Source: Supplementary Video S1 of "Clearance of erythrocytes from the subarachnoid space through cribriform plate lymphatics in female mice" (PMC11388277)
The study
The authors infuse fluorescently labelled autologous red blood cells (RBCs) into the cerebrospinal fluid space of female mice and ask whether, and by which routes, the cells leave it. They image living animals, freshly dead animals and tissue sections.

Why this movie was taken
It is a test of the labelling method. RBCs stained with the far-red membrane dye DiD (magenta) were injected into a vein, not into the cerebrospinal fluid; the methods give 35 million cells into the tail vein, about 0.22% of a mouse's RBCs. The ear's microvasculature was filmed in vivo directly afterwards. The opening frame overlays green and magenta, with a white dashed line outlining the vessel; the last frame shows magenta only. Green is Prox1-EGFP, a reporter for lymphatic vessels, here in the skin, plus tissue autofluorescence, against which vessels can appear as dark streaks. Scale bar 200 µm. A printed counter reads 15.121 in the last frame; its unit is not given, probably seconds. The frame interval is not stated.

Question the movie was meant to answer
Can DiD-labelled RBCs be detected in the circulation of a living mouse, and how do they appear in the ear's vessels?

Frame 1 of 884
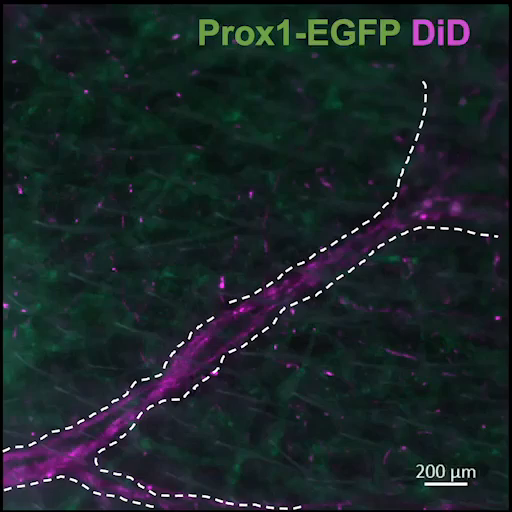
The skin of a living mouse ear is fed by arterioles that branch into capillaries about as narrow as a red cell, and drained by venules that merge into larger trunks. The heart drives red cells through this circuit, densely packed in the trunks and in single file through the capillaries. Separate lymphatics, reported by Prox1-EGFP, collect interstitial fluid and normally carry few red cells. About one red cell in 450 now carries DiD in its membrane, so the test is whether so sparse a population can be followed in flowing blood.

Labelled cells have already reached the ear. In the outlined trunk and its branches, DiD forms lengthwise streaks, as expected if many cells pass during each exposure and blur together, although a single frame cannot prove flow. The parallel strands with a darker gap may be an artery and vein running side by side, or streams within one vessel. In the surrounding skin, DiD appears as isolated dots and short dashes, probably single cells or small groups in capillaries, each of which holds too little blood to contain many labelled cells. The Prox1-EGFP channel is diffuse and shows no clear lymphatic, so this field says little about red cells in lymph.

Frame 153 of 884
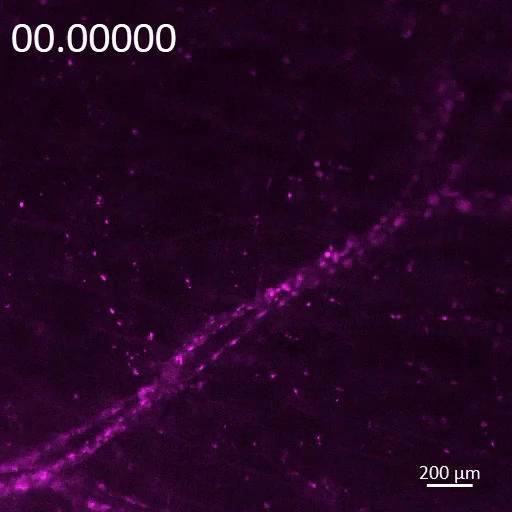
The labelled red cells in the trunk can now be resolved as separate cells or small clusters, because the held overlay has given way to the DiD recording at its zero time. The trunk that looked streaked is now beaded along its length. This supports the idea that the streaks were many moving cells blurred together, probably by a longer exposure, and not dye coating the vessel wall. The switch is one of imaging, so it does not show blood slowing.

Two DiD-rich strands still run side by side with a dark gap, which makes a chance cluster of cells unlikely, but an artery-vein pair and separate streams in one vein both remain possible. In the surrounding skin, dots line up in a loose chain that slants toward the trunk, probably labelled cells spaced along a small side branch otherwise filled with unlabelled blood. Direction and speed cannot be read yet.

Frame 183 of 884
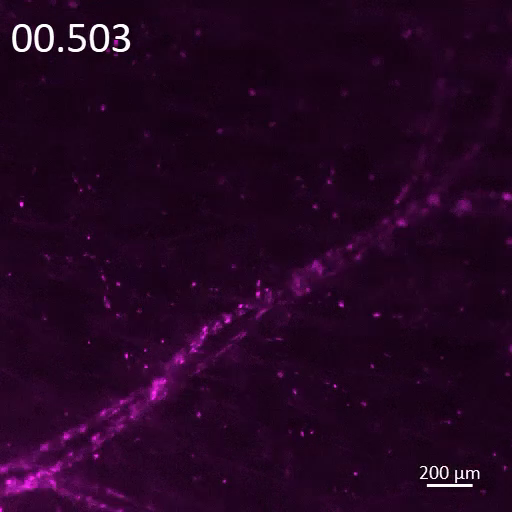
The labelled red cells are being carried through the vessels by flowing blood. Over half a counter unit (probably seconds), the beads and gaps in the trunk rearrange while its course stays fixed. A dyed vessel wall would keep its pattern, so this turnover shows DiD is on travelling cells. At 1 mm/s, a plausible speed for small skin vessels, a cell would move about 125 µm between successive images, too far to tell it from similar neighbours, so I would not yet assign direction.

The two DiD-rich strands keep their dark gap despite the turnover, so they are stable flow paths, though an artery-vein pair and unmixed streams remain possible. One strand is now thinner and drawn into dashes, which may mean faster flow there.

In the surrounding skin, dots change places along the same side branch, as expected of capillary passage. One bright spot far from the trunk stays put, perhaps a stalled cell or a fixed fluorescent particle.

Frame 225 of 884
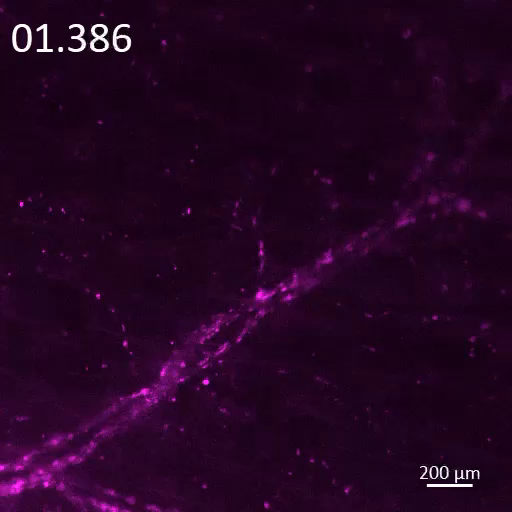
Labelled red cells are now being sent out through one small side branch while another returns them to the trunk. Where a short branch meets the trunk, DiD first appears as a dash at the junction, then as a line reaching over 200 µm outward, and then as dots further out while the base clears. This sequence fits blood leaving the trunk at roughly 1 mm/s if the unit is seconds, as a small arteriole would carry it.

On the other side, the slanting chain shows the opposite trend. Over the last three eighths of a counter unit, a group of dots shifts stepwise toward the trunk. If these are the same cells, they travel about 1 mm/s, so I would now call that branch a small venule rather than a capillary.

One branch filling outward and one draining inward need both a supplying and a collecting vessel in the trunk, which favours an artery-vein pair, as do the strands meeting and separating again. The far bright spot and two blurred ones near the trunk's fork persist, perhaps stuck cells or fixed fluorescence.

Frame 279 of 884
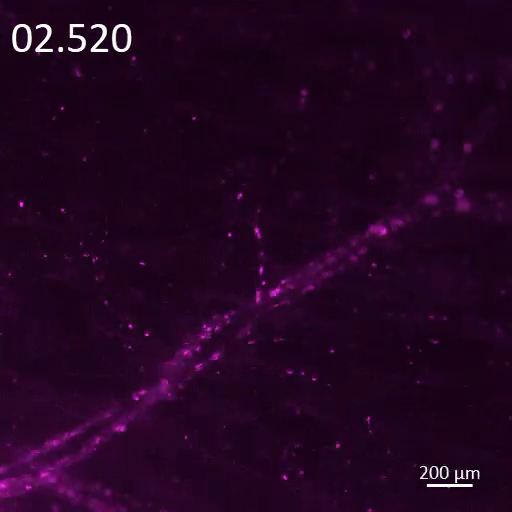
Labelled red cells run in opposite directions in the trunk's two strands, as they should in an artery lying beside its vein. Between the two crossings, patterns of DiD beads shift away from the fork at about 1 mm/s in the broad strand (if the unit is seconds) and toward the fork at about 1.3 mm/s in the thin one. On the far side of the crossing from the fork, the counterflow is about 1.3 against 2 mm/s. The strand that runs toward the fork, thin between the crossings, is therefore the artery and the other the vein, and the fixed sites where they part and meet are places where two vessels cross.

Supply through the small vessels comes in uneven bursts, as expected when a small labelled fraction is scattered in flowing blood. Over about 1.1 counter units the short branch joining the trunk loses most of its DiD, then dashes step outward from the junction by about 120 µm per image until a line of dots fills it, again as in an arteriole. The slanting branch thins and is repopulated. Such gaps probably hold unlabelled cells rather than halted flow, though arteriolar tone can also make capillary flow intermittent.

A bright cell or cluster beside the trunk has gone, whereas the distant bright spot and a few fainter ones remain, consistent with stalled cells or fixed fluorescence.

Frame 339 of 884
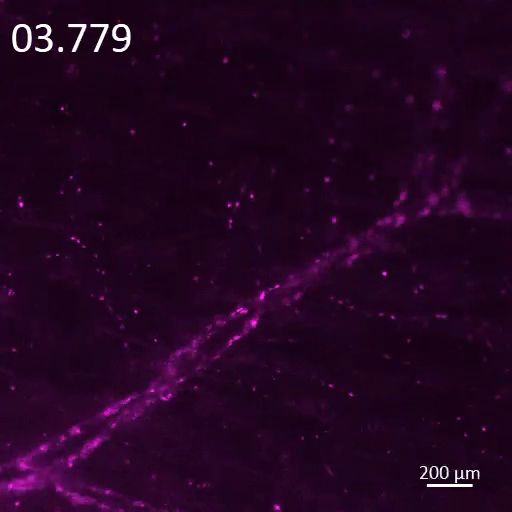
Labelled red cells continue to pass through the ear, and the set of small vessels holding them keeps changing. Over about 1.26 counter units the short branch joining the trunk loses its line of dots from the base outward, leaving a few cells further out. A loose row of cells is now clearest in a fine vessel on the trunk's opposite side, where dots shift toward the trunk at about 0.6 mm/s if the unit is seconds, so it is probably a venule. The trunk stays well supplied throughout, so the emptied branch is probably carrying unlabelled blood for a moment, although arteriolar narrowing cannot be excluded. If the unit is seconds, this is shorter than a mouse's typical circulation time of several seconds, so most arrivals are probably different cells, not returning ones.

The two strands still part and meet at the same places, as expected of an artery and vein that cross. Tissue between vessels shows no spreading DiD haze, so there is no sign of substantial leakage.

The distant bright spot still does not move. At the fork, labelled cells enter the branches beside two rounded patches that keep their place, so these remain likely to be stuck cells or fixed fluorescence.

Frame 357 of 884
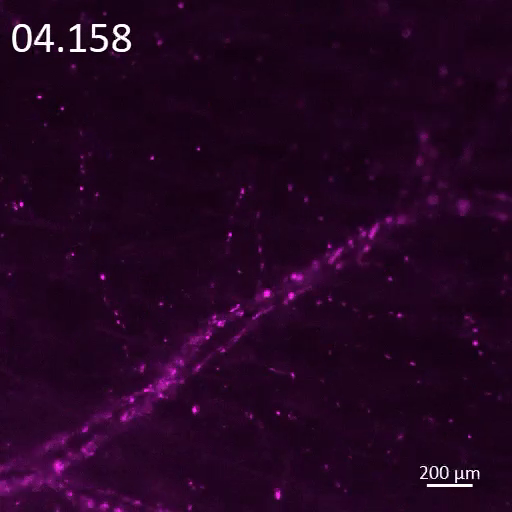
The skin's small vessels fill independently, and what I called one short branch now looks like two. Two fine rows of labelled cells run nearly parallel, and only one clearly meets the trunk. In that one, DiD strengthens at the junction, then lines the base, then appears as dots further out, again fitting outflow through a small arteriole. In the other, cells creep toward the trunk, as in a capillary or small venule draining it.

Beside the trunk, one strand between two crossings is a thin line of dashes while its partner is broader and granular. Arterioles are usually narrower and faster than their paired venules, so this texture agrees with the opposite flow directions seen earlier and supports the thin strand as the artery.

The distant spot and a second small one have not moved. At the fork, two rounded patches persist while neighbouring signal changes, so they are not simply passing cells; stuck cells, vessels seen end-on or fixed fluorescence could each hold signal there.

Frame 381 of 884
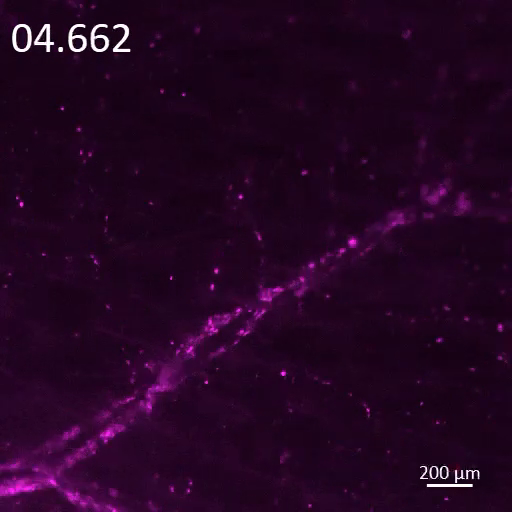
A single labelled cell, or a tight group, can now be followed through one skin microvessel. In the fine row that does not visibly join the trunk, a bright DiD dot advances toward the trunk in four similar steps, about 170 µm in 0.50 counter units. If the unit is seconds, that is roughly 0.3 mm/s, a plausible speed for a capillary or small venule and slow enough for successive positions to be matched.

The neighbouring branch probably carries blood the other way. It nearly empties, then DiD lines it from the trunk junction outward, and finally the base clears while a dash remains about 200 µm out. Outward flow explains this most simply, though a new cell arriving from the far end could mimic the last step.

The trunk's thin strand is now nearly as granular as its partner, so texture alone is a weak guide to which is the artery; the strands' opposite directions are the better evidence. The two isolated spots still do not move.

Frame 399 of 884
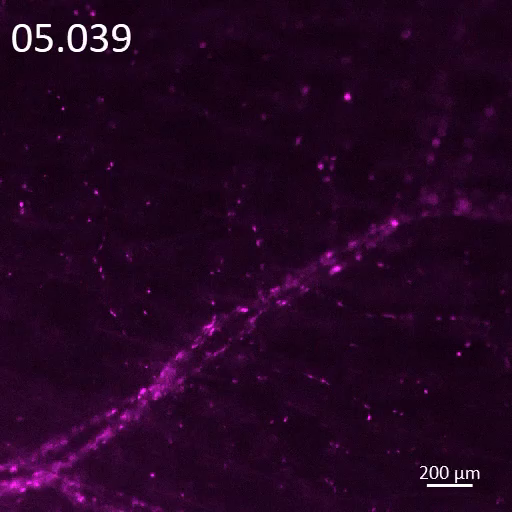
Labelled red cells cross the skin's microvessels at different speeds, as expected when each vessel's resistance sets its share of flow. In a fine vessel on the same side as the joining branch but closer to the trunk's other end, two successive DiD dots or dashes advance toward the trunk by similar steps, about 110 µm per 0.126 counter units. If these are the same cells and the unit is seconds, they travel near 0.9 mm/s. This suggests a small draining venule, though its junction is not seen.

The cell followed earlier keeps moving toward the trunk, at first near 0.3 mm/s; its last step is ambiguous because a second cell lies close by. Another cell creeps alongside the trunk at a similar pace, probably through a capillary.

In the joining branch, DiD again lines the base and then mostly clears while dots remain further out, so outward, arteriole-like flow recurs. On the opposite side, a long fine vessel becomes populated by dots that shift trunkward by about 80 µm per image, near 0.6 mm/s, fitting another venule. The distant spots stay fixed.

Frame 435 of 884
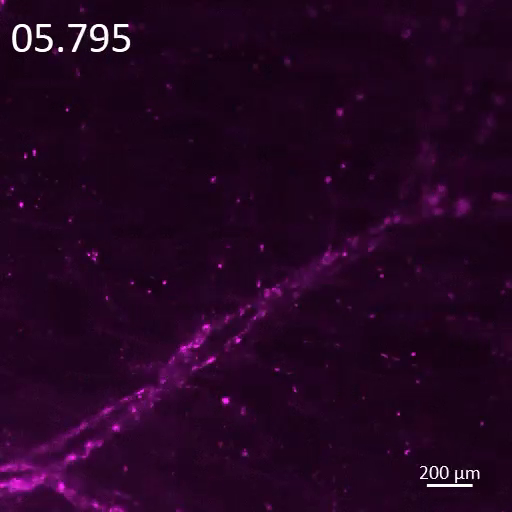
Labelled red cells are crossing neighbouring skin microvessels at very different speeds, which is how a branching network behaves when each path has its own resistance. Between the slanting branch and the trunk, one DiD dot creeps about 80 µm away from the trunk and toward that branch in small successive steps, near 0.1 mm/s if the unit is seconds, so a narrow capillary draining to the slanting venule is likely. Another dot now sits where it began, probably a second cell on the same path, which could be mistaken for a fixed spot if only the endpoints were compared.

In the slanting branch, a loose group shifts toward the trunk by roughly 70 to 115 µm per 0.126 units, gathers close to it, then is gone as the branch empties. This strengthens the draining-venule reading, although entry into the trunk is inferred.

The joining branch also loses most of its DiD, probably as a stretch of unlabelled blood leaves the artery through it. Trunk beads turn over within the same paired paths, and the distant bright spot has still not moved.

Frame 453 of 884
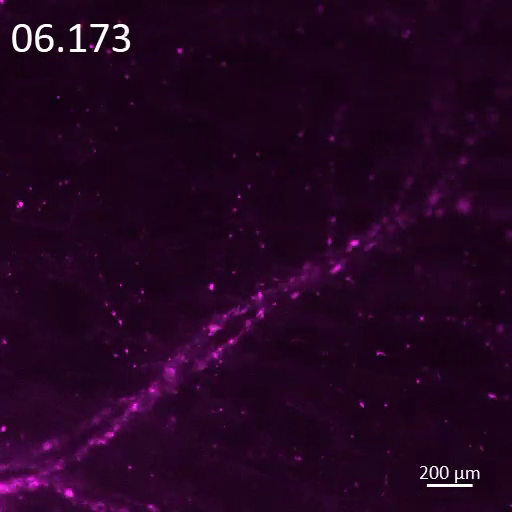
Labelled red cells are refilling the slanting branch as a short single-file train, so its earlier emptiness was a gap in labelled cells and not stopped flow. Three or four DiD dots keep their order as they advance toward the trunk by roughly 100 to 120 µm per 0.126 units, near 0.9 mm/s if the unit is seconds. This again fits a draining venule.

Nearer the trunk's midpoint, a brighter cell or tight cluster approaches the trunk more slowly, in even steps totalling about 100 µm over 0.38 units, or 0.26 mm/s. It is probably in a capillary or a narrower venule.

The joining branch regains a spaced row of cells. Dots near its junction are followed one image later by dots 110 to 150 µm further out, as expected of outflow near 1 mm/s through an arteriole, although successive cells of similar brightness could be mismatched.

Beads in the trunk turn over along the same paired paths, while the distant bright spot remains fixed.

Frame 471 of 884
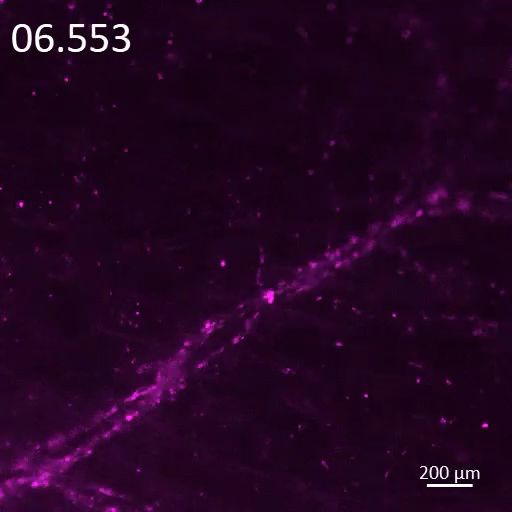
Labelled red cells follow one another through the same skin microvessels toward the trunk, so each path keeps a characteristic speed. The bright cell or cluster last seen nearing the trunk is gone. A second, faint at first, advances behind it along what is probably the same path, in even steps totalling about 130 µm over 0.38 units, near 0.34 mm/s if the unit is seconds. The endpoints alone would suggest one cell moving backward. Similar speeds for successive cells suggest steady flow set by that vessel's resistance.

In the slanting branch, the leading cells reach the trunk's edge, where a short DiD smear now touches it. This strengthens venous drainage into the trunk's vein, though actual entry is not resolved.

The joining branch is refilled from its base. DiD first lines the junction, then dashes lie further along the branch while a bright cluster appears in the trunk beside the junction, which fits cells leaving the artery here, although the cluster's own source is unclear. The distant spot stays fixed.

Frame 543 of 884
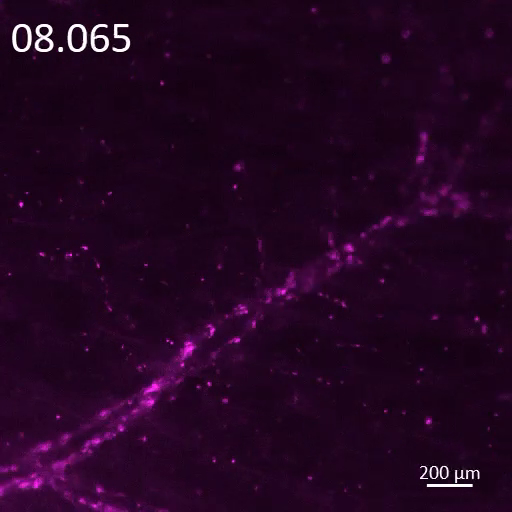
Blood now appears to be draining into the trunk's fork through one of the branches there. A bright DiD dash, probably several labelled cells travelling together, appears about 500 µm out along this branch. A quarter of a counter unit later a similar dash lies roughly 250 µm nearer the fork. If it is the same group and the unit is seconds, it moves near 1 mm/s, which suggests a venule, though two positions are thin evidence.

Beside the trunk, two close DiD dots keep their spacing while creeping about 50 µm toward it over half a unit, near 0.1 mm/s, as expected of cells in single file in a capillary. Labelled cells also line a bent path some 600 µm long, probably the upstream course of the slanting venule.

The cluster at the joining branch's junction left within a quarter unit, so it was mobile rather than lodged. The trunk's paired paths stay put while their beads turn over, and the distant spot remains fixed.

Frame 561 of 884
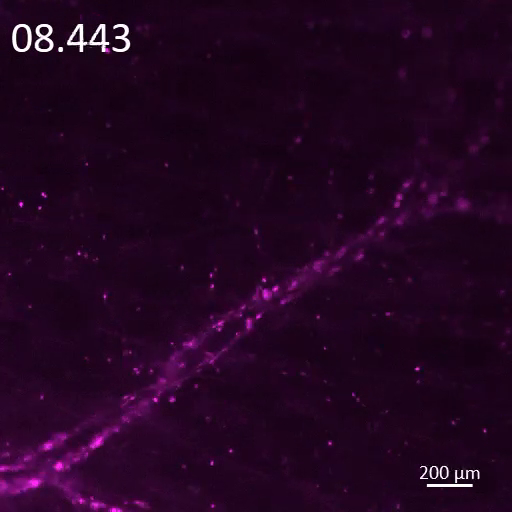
Several small vessels now deliver labelled red cells to the trunk, as venules do when they gather blood from capillary beds. In the fork branch followed earlier, the leading edge of the DiD dash advances about 115 to 140 µm per 0.126 units, near 1 mm/s if the unit is seconds. It then loosens into a row of dots continuous with the trunk strand that flows away from the fork. This strengthens the venule reading and confirms that strand as the vein. A second vessel running beside this branch carries cells outward at a similar speed, so it is probably the paired artery.

The joining branch carries blood outward. DiD brightens at its base, and a dash then lies about 150 to 200 µm out as the base dims, which fits supply from the artery, although a few images alone could be matched the other way.

Dashes round the bend and descend the slanting branch near 0.8 to 1 mm/s, supporting the bent path as its upstream course. The creeping pair beside the trunk advances only about 20 µm, then dims, perhaps leaving focus. The distant spot stays fixed.

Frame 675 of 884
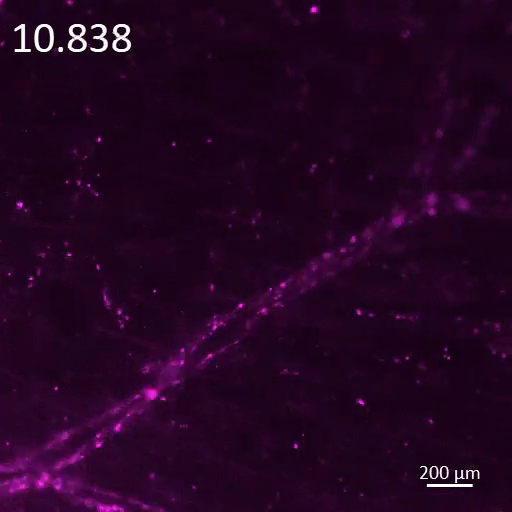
Labelled red cells keep entering the same skin vessels more than ten counter units into the recording, but one artery branch at the fork goes without them for a while. From about 9.2 to 10.2 units almost no DiD is seen in it, while its paired vein keeps delivering cells; then a dense group moves out along it. An unlabelled stretch of blood, uneven sharing of cells at the upstream branch point, or brief arteriolar narrowing could each explain this. If the unit is seconds, the recording now exceeds a typical mouse circulation time, so some cells may be on a second pass, though none can be recognised as returning.

The slanting venule fills, nearly empties and refills with a dense group of cells, while other DiD dots now outline several fine paths farther upstream. These are probably tributaries delivering a cell-rich burst together, though their junctions are unseen. The joining branch also fills and empties, still with outward steps near 1 mm/s, and across the trunk a fine vessel holds a broken row about 600 µm long that shifts trunkward near 0.7 mm/s.

The trunk's strands keep their crossings, where DiD repeatedly brightens, probably because the vessels overlap. The rounded patches at the fork and the distant spot persist, consistent with end-on vessels, stalled cells or fixed fluorescence.

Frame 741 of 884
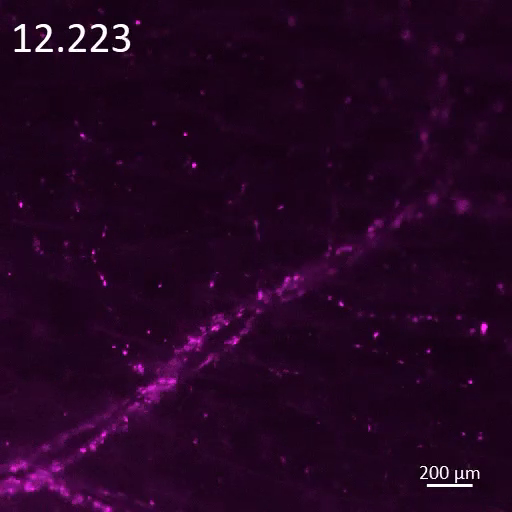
Skin venules continue to feed labelled red cells into the trunk in separate bursts. The slanting venule's dense group thins out, leaving it sparse after about 0.6 counter units, then a spaced row of DiD dots refills it down to the trunk's edge, again near 0.8 mm/s. Close to that junction, a DiD dot or small cluster also creeps about 50 µm the other way, away from the trunk, near 0.05 mm/s if the unit is seconds. This is probably a labelled cell in a narrow capillary running alongside the venule, though a cell loosely held at the venule wall is possible.

In the joining branch, DiD touches the trunk, then a dash lies clear of it and the base largely clears, which fits continued outflow near 1.3 mm/s from the artery.

Across the trunk, a broken row now traces a fine vessel for almost 700 µm, ending near the trunk. Its cells shift trunkward near 0.6 mm/s, so it is probably another tributary. A bright cluster newly appears at its far end. The trunk stays well supplied along the same paired paths, and the distant spot remains fixed.

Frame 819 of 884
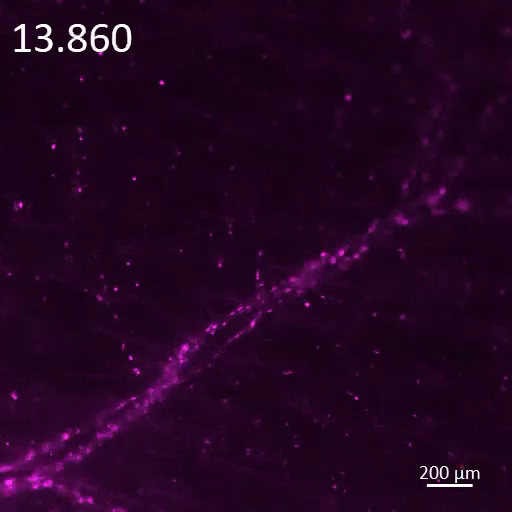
Labelled red cells keep crossing the same skin microvessels, so the pattern of intermittent supply through fixed paths continues. In the vessel across the trunk, the bright cluster at the far end is gone within a quarter unit, so it was probably travelling, not lodged. The row of DiD dots then empties and refills there, still drifting trunkward.

The slanting venule thins and is restocked to the trunk's edge, and a loose column of dots lies farther upstream. Near its junction, some DiD is present at every moment compared. Part of this is the slow cell or cluster seen before, which moves about 75 µm further from the trunk over about 1.6 units, near 0.05 mm/s if the unit is seconds, while faster venous cells pass it. It is therefore not a fixed particle, and a narrow capillary beside the venule explains it most simply.

In the joining branch, DiD at the base is followed by a dash well outside the trunk, compatible with outflow from the artery.

The trunk's lower strand is repeatedly a thin line of dashes beside a broader, granular partner. Its beads shift toward the fork near 1.8 mm/s and its partner's away from the fork near 0.9 mm/s, as expected of artery and vein. The distant spot remains fixed.

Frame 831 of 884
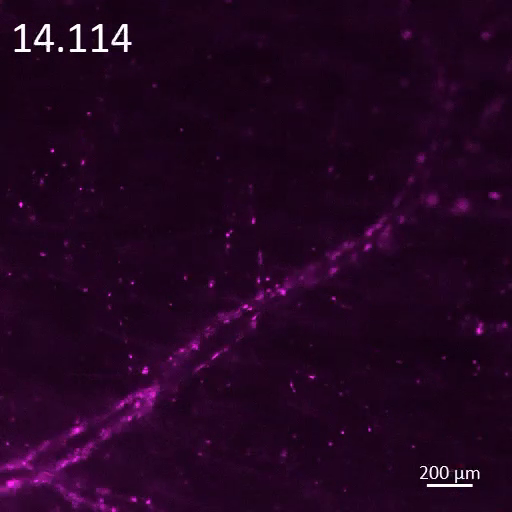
Labelled red cells are still draining slowly toward the trunk through a narrow skin microvessel, a capillary or small venule. In the fine row that does not visibly join the trunk, two DiD dots keep a spacing of roughly 50 µm while advancing about 65 µm in 0.25 counter units, near 0.25 mm/s if the unit is seconds. Ahead of them, a brighter cell or tight cluster moves about 100 µm closer in two similar steps, near 0.4 mm/s. They may share one curved path, linking cells I previously treated as separate routes, though the gap between them is not traced by signal.

The joining branch carries cells outward: DiD dashes near its base lie over 100 µm further out one image later, while the junction brightens behind them as more cells follow from the artery. The slanting venule still ends in DiD beside the trunk. A bright cluster appears far across the trunk, its source unknown. At the fork, the rounded patches persist while neighbouring signal changes.

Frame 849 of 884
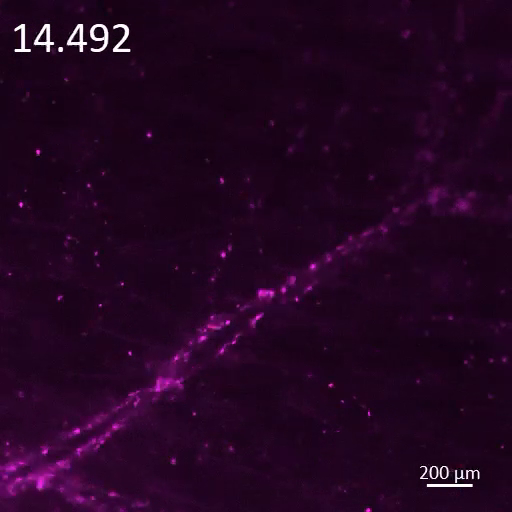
The slow microvessel beside the trunk now looks like one continuous path through which cells move in single file. The closely spaced labelled cells seen earlier keep advancing toward the trunk, by about 30 to 40 µm per 0.126 counter units (near 0.3 mm/s if the unit is seconds). The next DiD dot lies within about 20 µm of where the brighter leading cell had been, so signal now bridges the gap and strengthens the shared-path idea. The leading cell is lost near the trunk's edge, so its entry is inferred.

Across the trunk, a labelled cell or group approaches in two steps of about 100 to 110 µm, near 0.8 mm/s. This agrees with the trunkward drift of cells on that side and supports venous drainage from it, although different cells could be involved.

In the slanting venule, the cluster beside the trunk leaves while two cells upstream advance about 85 µm with similar spacing. The far cluster across the trunk has also gone, so it was probably mobile; the distant spot remains fixed.

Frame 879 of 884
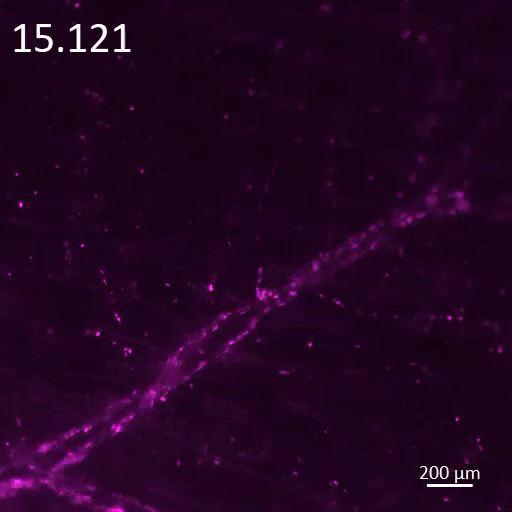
Labelled red cells keep circulating to the end, and the slow and fast side vessels keep their own pace. In the slow microvessel beside the trunk, one DiD dot, apparently the leading cell of the close pair, advances about 150 µm in five even steps, near 0.24 mm/s if the unit is seconds. In the slanting venule a dash moves trunkward by about 110 and then 90 µm per 0.126 units, near 0.8 mm/s.

Beside that venule's junction, the DiD dot that had been creeping away from the trunk now stays within about 10 µm until a cluster appears there. It has almost stopped, as cells can in a narrow capillary with little driving pressure, though a cell held at a wall is also possible.

The joining branch empties and refills at its base, with dashes again moving outward. Across the trunk, a broken row spans about 600 µm and drifts trunkward near 0.7 mm/s. The distant spot remains fixed.

Overall, DiD-labelled cells are clearly detectable in flowing blood: separable in small vessels, crowded in the trunk's artery and vein, which still carry them in opposite directions, with no evident leakage. The cells' longer-term survival remains untested here.

